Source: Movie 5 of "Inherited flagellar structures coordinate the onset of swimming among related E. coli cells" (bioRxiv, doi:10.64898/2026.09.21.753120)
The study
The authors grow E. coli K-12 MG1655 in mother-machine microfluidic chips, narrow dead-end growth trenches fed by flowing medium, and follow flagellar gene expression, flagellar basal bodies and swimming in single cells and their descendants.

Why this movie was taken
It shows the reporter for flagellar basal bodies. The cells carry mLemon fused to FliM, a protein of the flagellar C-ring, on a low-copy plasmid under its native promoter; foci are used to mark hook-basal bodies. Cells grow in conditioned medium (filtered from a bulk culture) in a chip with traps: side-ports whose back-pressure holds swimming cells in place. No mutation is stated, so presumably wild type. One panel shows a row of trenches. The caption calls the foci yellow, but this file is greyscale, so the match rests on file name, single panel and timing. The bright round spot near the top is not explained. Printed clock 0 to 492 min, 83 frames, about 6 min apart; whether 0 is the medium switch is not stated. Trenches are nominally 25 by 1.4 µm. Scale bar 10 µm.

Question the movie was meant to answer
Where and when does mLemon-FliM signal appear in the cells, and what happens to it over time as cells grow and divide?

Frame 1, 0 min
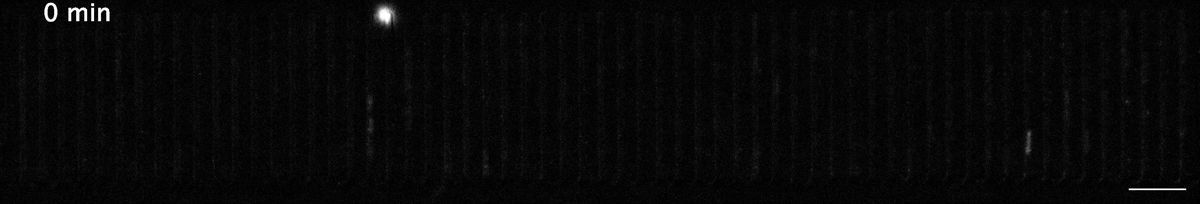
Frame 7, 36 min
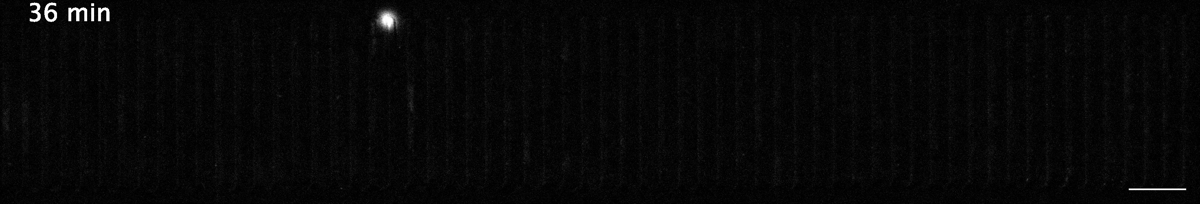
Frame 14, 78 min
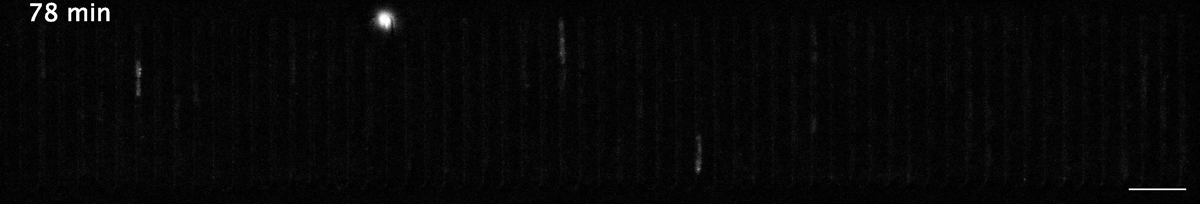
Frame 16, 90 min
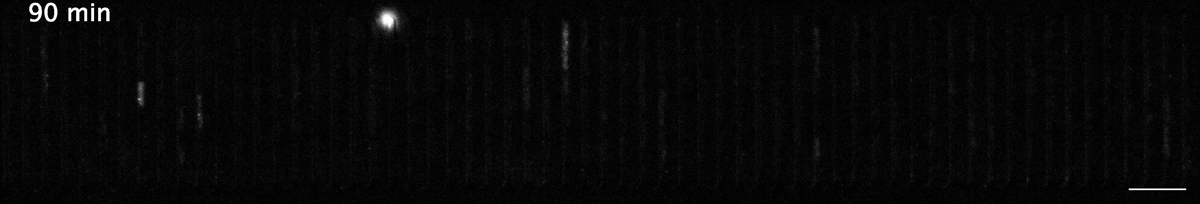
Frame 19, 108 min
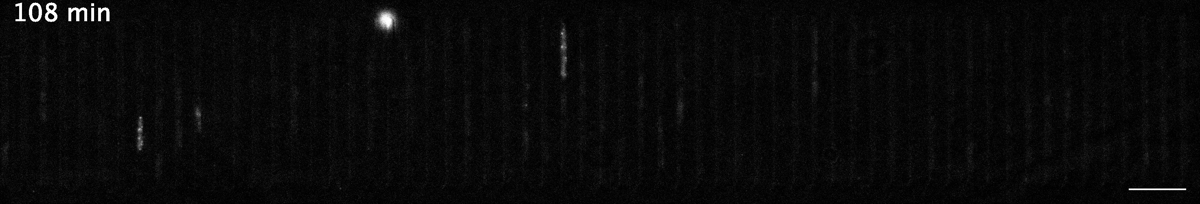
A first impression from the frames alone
Expressing cells back up toward the closed end before they disappear. Seen: positive cells move about 2–4 µm inward, against the direction of growth, at 0–6, 102–108, 204–210, 216–222 and about 228 min. Each is gone within roughly 6–24 min, though some losses are at the outlet. The fixed round spot drifts only about 1 µm over the movie, so stage drift does not explain this. Inference: retreat may mark the onset of thrust, with cells swimming both ways in a loose trench before escaping. Only FliM-positive cells can be tracked here, so it is not known whether low cells retreat equally often.

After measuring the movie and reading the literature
Four flagellated cells step inward before signal loss
In 4 of 61 trenches a bacterium building flagella stepped 1 to 4 micrometres toward the closed end and its signal vanished within 24 minutes, which fits the back-and-forth swimming the authors describe but does not prove it.

The tests that would decide this, a paralysed strain and a marker of every cell in the same chip, are not in Movie 5. The one predictive test I could run was uninformative.

Growth normally pushes cells toward the open end. Four FliM-positive cells or pairs, in 4 of 61 trenches, step the other way: x1026 at 0-6 min, x139 at 102-108, x580 at 204-210 and x872 at 216-222, by 1 to 4 µm. Two other candidates failed inspection. The field does not move with them, though a haze coincides with the largest step. All four signals vanish within 24 min, but so do bright signals in 15 of 39 inner and 28 of 41 outer trench-frames. An automatic count finds inward steps in 30 of 215 bright and 49 of 291 dim steps; splits and noise spoil both, and they give no support for specificity.

Movie 2 marks every cell, in a chip without traps. Inward shifts occur in 7 of 135 trench-frames centred on Class III-high cells and 74 of 26,835 for low cells; the stricter cut gives 3 against 52. These come from few trenches, some matches are doubtful, and an earlier count over all depths gave a smaller contrast, 4.2% against 1.4% of windows. Low cells beside a bright one also move more, 8 of 729, so bystanders are displaced. By eye, bright cells open gaps, shuttle and leave.

The likeliest reading, at about 60%, is thrust in a loose trench. The main rival is passive displacement. The paper says the trap chip opposes swimming with a current, which could push a loose cell inward, and loose groups shift inward in Movie 6. Position every 6 min cannot separate these, and FliM marks a basal body, not a turning motor. What is seen is the step and the loss; thrust and exit by swimming are inferred.

The behaviour is already in the source paper, which describes cells swimming back and forth before exit and none of this in flagellin-less cells. Figure S8A shows a FliM-bright cell moving outward, inward, then out. I opened Figures 1, 3, S2 and S8, not the trap-chip figures 2, S3 and S7. Back-and-forth movement in narrow passages is published too (PMC12820085), as is E. coli swimming along narrow tunnels (PMC7214458). What remains is an unproven idea: an inward step might date the onset of thrust.

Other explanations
1. Passive inward displacement of a loose cell by the trap's opposing current, an outer neighbour's growth, or shoving: about 30%. For: the current is described by the authors; loose groups shift inward in Movie 6; bystanders move more in Movie 2 (8/729 against 0.28%). A steady current moving only loose cells is not excluded by the still neighbour. Against: enrichment in Class III-high cells in Movie 2, without a trap.
2. Identity switch when a sibling leaves: about 5-10% for x139, x1026 and x872, higher for x580. For: it explains most inspected automatic hits. Against: size and brightness are broadly kept while both edges move.
3. Chip-wide pressure pulse or stage shift: under 5%. Against: no joint step, spot fixed. For: haze at frame 19, affecting the x139 event only.

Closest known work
Source preprint 10.64898/2026.09.21.753120 (opened, keyword passages): same back-and-forth movement before exit; it does not count inward steps or cite Movie 5 for them.
PMC12820085 (opened): bacteria in one-micrometre passages make back-and-forth movements with switchbacks within seconds; different main species, no growth or flagellar gene reporter.
PMC7214458 (opened): non-tumbling E. coli swim along narrow tunnels; same confinement, no reversal or onset of expression.
PMC7326100 (not opened, abstract only): swarm cells back out of traps by reversal.
Left as new: only the unproven idea of using the inward step as a timing mark.

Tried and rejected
Automatic inward count in Movie 5 (bright 30/215, dim 49/291): rejected as a rate; taken at face value it goes against specificity. Movie 2 over all depths: high 13/313 windows against low 2740/195,824 (4.2% against 1.4%), a smaller contrast, because low windows near the open end alias when outer cells leave; depth was then limited. With shifts to -8 included, 13/135 against 245/26,835 trench-frames. A check gave no output. Trench emptiness on the closed side could not be read from autofluorescence. Loss after retreat is uninformative.

